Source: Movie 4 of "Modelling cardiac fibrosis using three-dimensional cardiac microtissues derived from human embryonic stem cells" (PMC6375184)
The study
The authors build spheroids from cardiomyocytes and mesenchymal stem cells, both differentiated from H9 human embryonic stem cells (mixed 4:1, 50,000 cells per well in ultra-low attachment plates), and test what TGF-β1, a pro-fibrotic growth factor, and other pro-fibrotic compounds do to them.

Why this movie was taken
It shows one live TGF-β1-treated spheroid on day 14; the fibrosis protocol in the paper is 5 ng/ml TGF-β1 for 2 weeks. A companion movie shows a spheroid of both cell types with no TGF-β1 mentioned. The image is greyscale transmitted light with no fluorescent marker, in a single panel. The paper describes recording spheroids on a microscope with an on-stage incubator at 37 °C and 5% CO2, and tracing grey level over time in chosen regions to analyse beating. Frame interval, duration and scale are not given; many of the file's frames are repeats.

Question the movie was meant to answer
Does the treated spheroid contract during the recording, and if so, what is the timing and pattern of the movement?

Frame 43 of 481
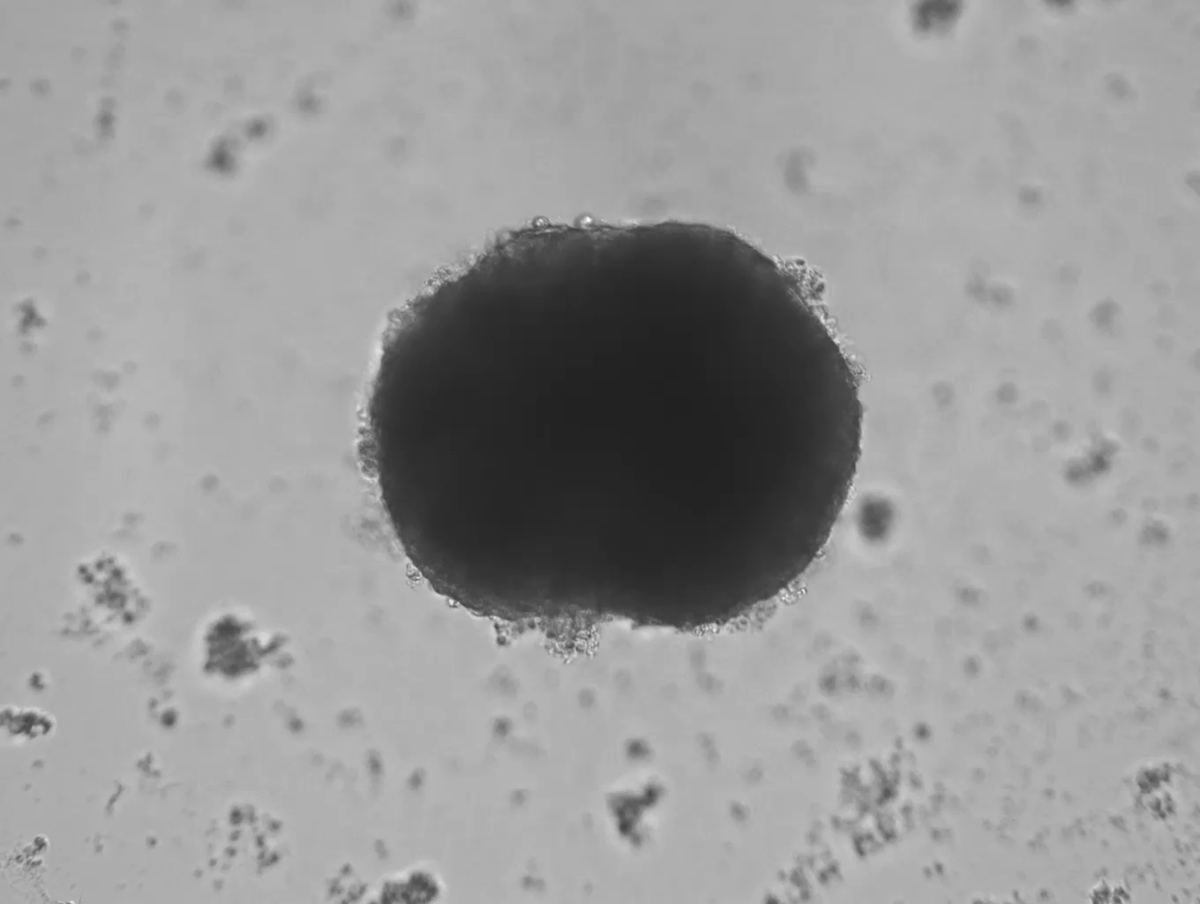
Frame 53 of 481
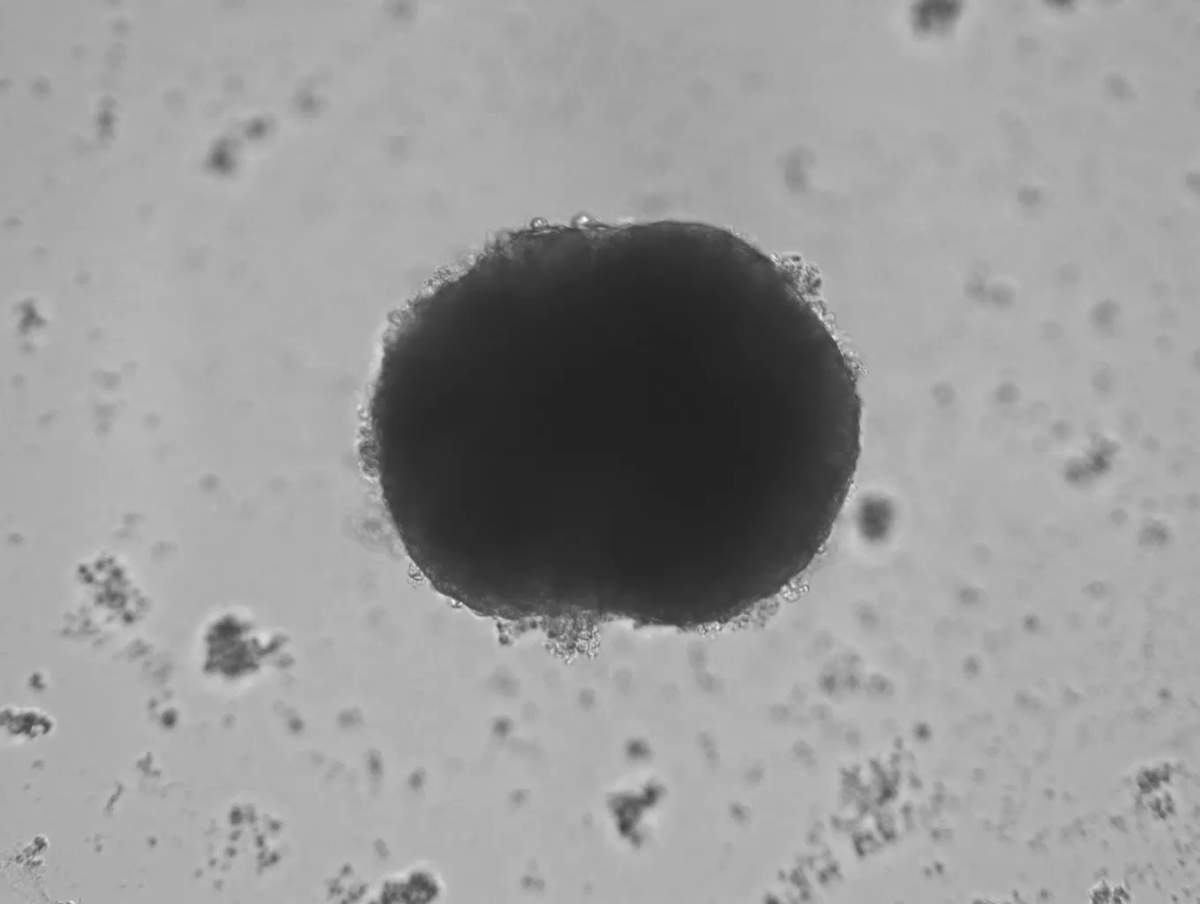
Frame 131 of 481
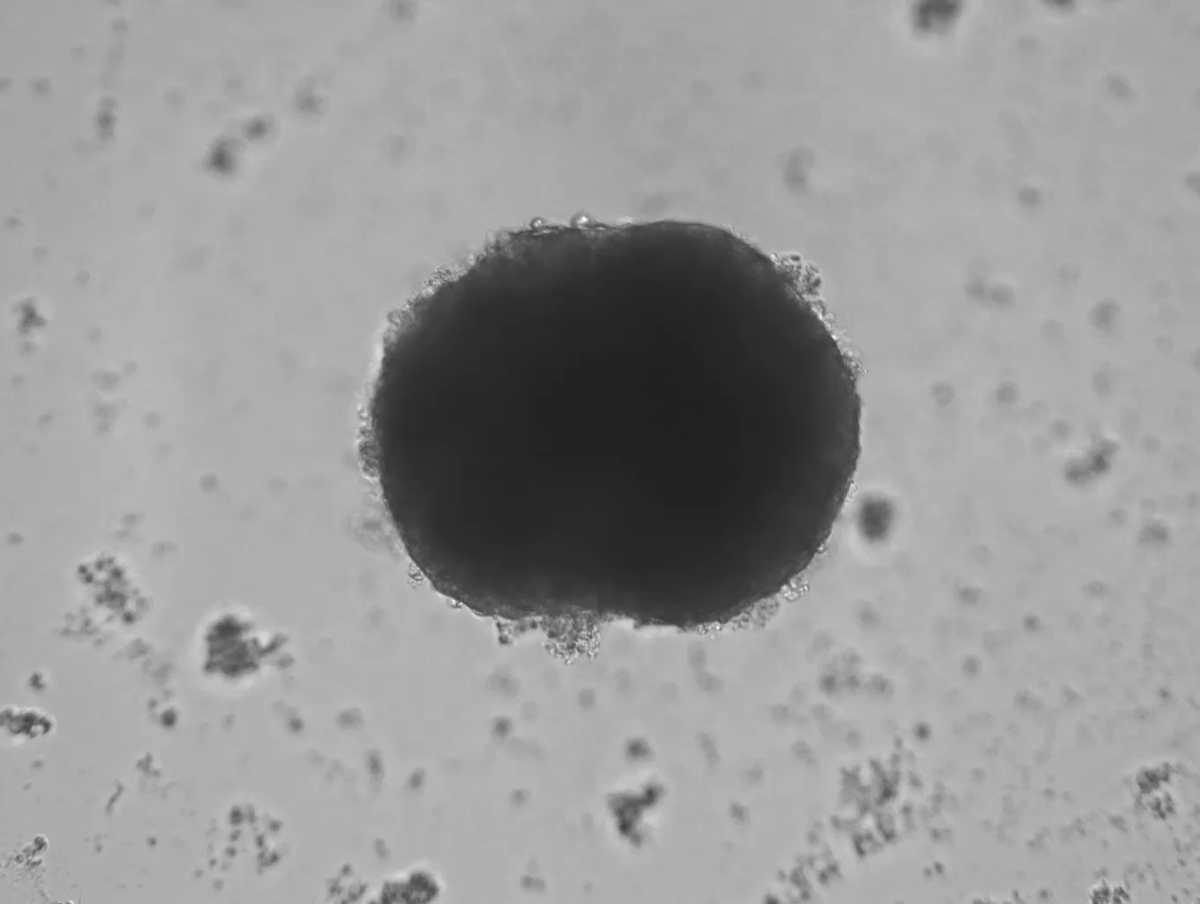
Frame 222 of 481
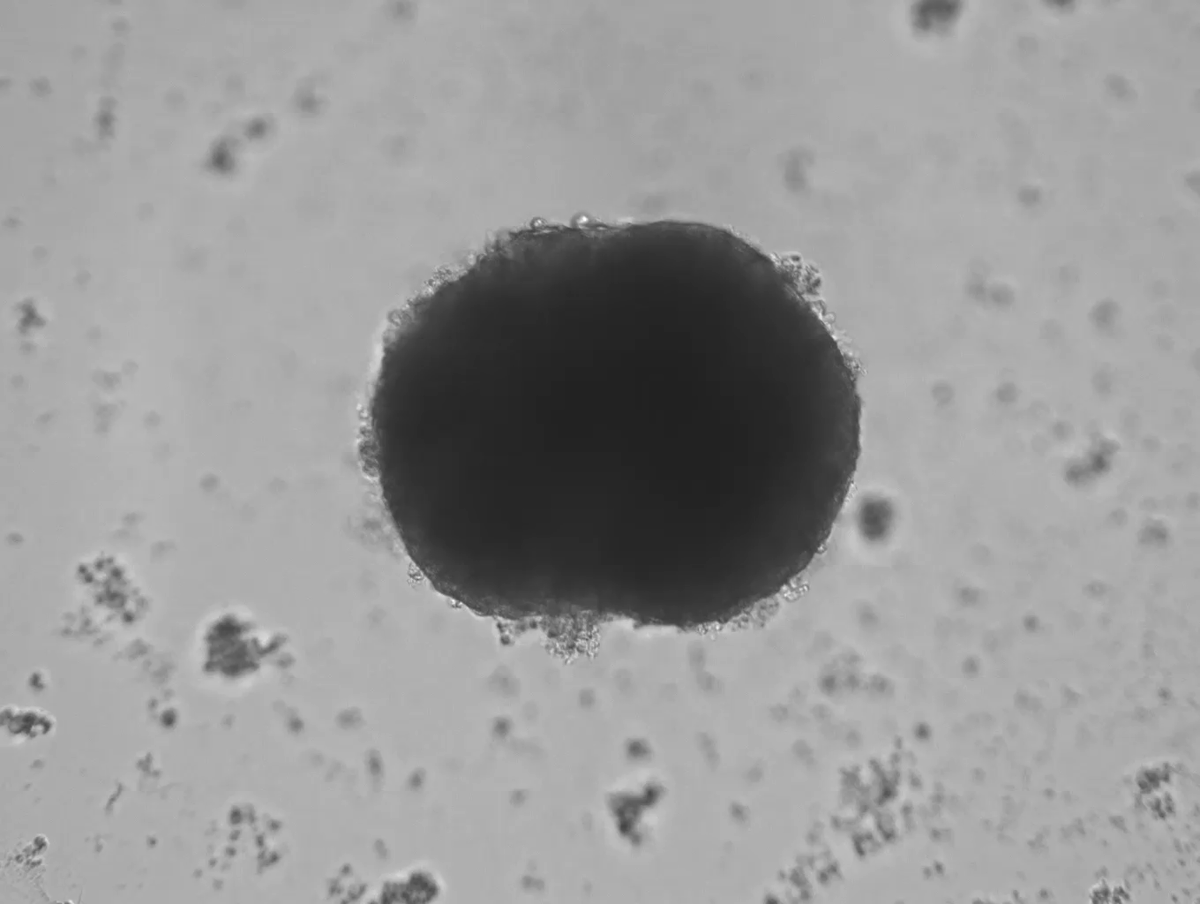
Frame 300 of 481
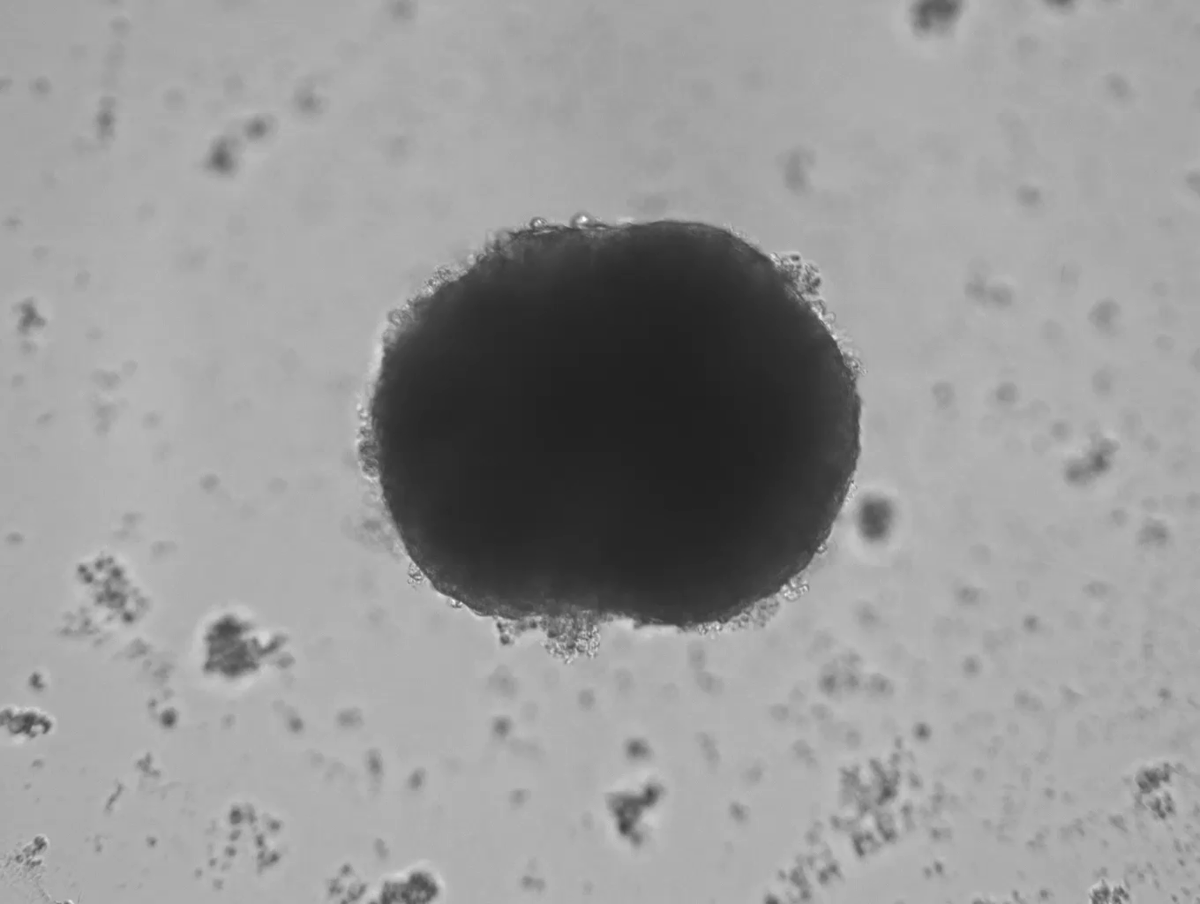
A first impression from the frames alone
Every beat is a fixed doublet: two same-direction pushes from one rest position. Seen: in all nine beats the rim moves out, slips back to about a third to a half of the first peak, then is driven out again to about 80-90% of it, 6 to 7 frames later, before a fast release. The kymograph shows the notched pair at each event, with no single-push beat and no extra pair. Known: excitation can recur at a fixed coupling through an early afterdepolarisation, re-entry, or delayed activation of a poorly coupled region, and slow, patchy conduction is a recognised result of fibrosis. Inference: the second push is either a coupled second excitation, a later-activated domain, or a mechanical rock of the body out, back and out. The rim as a whole does not swing past rest between pushes, which argues against a simple rebound. If the cause is electrical, beat counting by grey-level peaks could count each cycle twice.

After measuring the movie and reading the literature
Heart spheroid gives a double push each beat
One beating human heart-cell spheroid, labelled as TGF-β1-treated, makes two pushes in the same direction in all nine filmed beats; the paper already plots this double peak as "irregular beating", and the movie offered as its untreated companion is the same recording.

The cause of the double push cannot be tested here: the movie has no voltage, calcium or time scale, and no independent untreated recording of this tissue is supplied. What can be said is what moves, and when.

One spheroid contracts in a regular rhythm and each contraction is double: nine of nine events, the last cut off by the end of the file. Onsets are 53-56 frames apart (CV 2.3%). In each event the rim advances, falls to 0.36-0.49 of the first peak, advances again to 0.76-0.84 about 6.4 frames later, then releases. The second advance is present in 191 of 192 site-beats. Compression refreshes fall at other phases. The first reader was right about the doublet, but the rim mainly slides round by about 1°, with less than 1 px of mean outward motion.

Both pushes share one spatial pattern (cosine 0.996), which favours renewed activity of the same tissue. After release the rim as a whole passes rest by at most 1.5%, where a simple ringing model predicts 32-51% for an instantaneous release; the real release is slower, so this only weakens that model. Other measurements point away from my reading. The second rise is slower. The left side relaxes more deeply and earlier than the right. One site goes past rest between pushes in six of eight beats. I put an aftercontraction at slightly under even odds, with domains acting apart and passive rocking as live rivals.

Fibrosis cannot be tied in from the movies. The companion file, labelled as the same cell mixture with no TGF-β1 mentioned, is the same recording shifted by 2 px: frames match at r = 0.999 and shoulder motion at r = 0.9998. Additional file 2, another spheroid, has single beats at three of four sites. Movie 2 is too coarsely sampled to judge.

The paper already plots the phenomenon. Fig. 5a appears to show this spheroid as TGF-β1-treated, with six split-topped beats beside four single-peaked beats of one control, and the text calls it irregular beating. Here the intervals are regular and the abnormality lies within each beat. Grey-level peak counting risks nearly doubling the rate: two of seven regions gave 17 peaks for nine beats, and the range was 10-20.

Aftercontractions during relaxation are known in drug-treated rat engineered heart tissue; a comparable TGF-β1 microtissue study reports none in the passages read. Calcium and rim imaging in several treated and genuinely untreated spheroids would decide it.

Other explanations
1. Asynchronous or opposing domains in a two-lobed body under one excitation (about 30%). FOR: two-lobed outline; the left falls to about 0-0.3 of its first peak at the dip while the right holds about 0.4-0.5; left/bottom-left falls 0.3-0.7 frame earlier; the 150° site goes past rest at the dip in 6 of 8 beats. AGAINST: same pattern in both pushes and rises mostly within about 0.3 frame of each other (weak sites up to 1.1); the right also relaxes more slowly after the second push.
2. Passive mechanical rebound or rocking of a loose body (about 20%). FOR: motion is mainly a 1° turn of an unanchored body; slower second rise. AGAINST: little undershoot, with the caveat on release speed. Out-of-plane rocking or a contact snag is not excluded.
3. Codec, stage or splice artefact (<3%): key-frame phase varies, distant background lacks the doublet, intervals are not loop-identical.
4. TGF-β1/fibrosis as upstream cause (cannot tell; compatible with 1, 2 and the best guess). Fig. 5a shows one control trace with 4 of 4 single peaks and one treated trace with 6 of 6 split peaks: one trace per condition, no count of spheroids.

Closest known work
Nearest: PMC6375184 (source, opened) plots the split peak, apparently from this spheroid, as irregular beating. Left as new: only the measurement (regular intervals, fixed doublet, mostly rotation) and the duplicate movie files.
PMC4160570 (opened, passages): rat engineered heart tissue given 4-aminopyridine shows aftercontractions in the relaxation phase of prolonged twitches, abolished by RyR2 or NCX inhibitors. Same: second contraction before full relaxation. Differs: rat, drug-induced, with beat-to-beat irregularity.
PMC7290967 (opened, passages): TGF-β1-treated human iPSC-CM/fibroblast microtissues beat faster, with smaller amplitude, shorter relaxation and unchanged action potential profile. Differs: no doublet in the passages read.
PMC7511828 (opened, passages): hiPSC-CM sheets with fast and slow relaxation phases, not a re-advance.
PMC3984432 (opened, passages): single hiPSC-CMs, some areas pushed outward in contraction.
PMC3433449 (abstract opening only): afterdepolarisations in CPVT iPSC-CMs; a lead.

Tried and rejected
- Compression or repeated-frame artefact: rejected.
- Inertial ringing: disfavoured, not excluded.
- Separate spatial pattern for the second push: not found.
- No rim point passing rest between pushes: not true of the 150° site, 6 of 8 beats.
- Coupling that tracks cycle length: separation drifts 5.9 to 6.7 frames; Spearman 0.62, p=0.10, n=8.
- Movie 3 as an untreated control: rejected, same recording.
- Double counting by grey level: supported but ROI-dependent; seven 24-px regions gave 10-20 peaks for nine beats, two of them exactly 17.
- Two scripts stopped on errors and were redone in checks.
- Literature searches found no closer doublet in TGF-β1 microtissue.

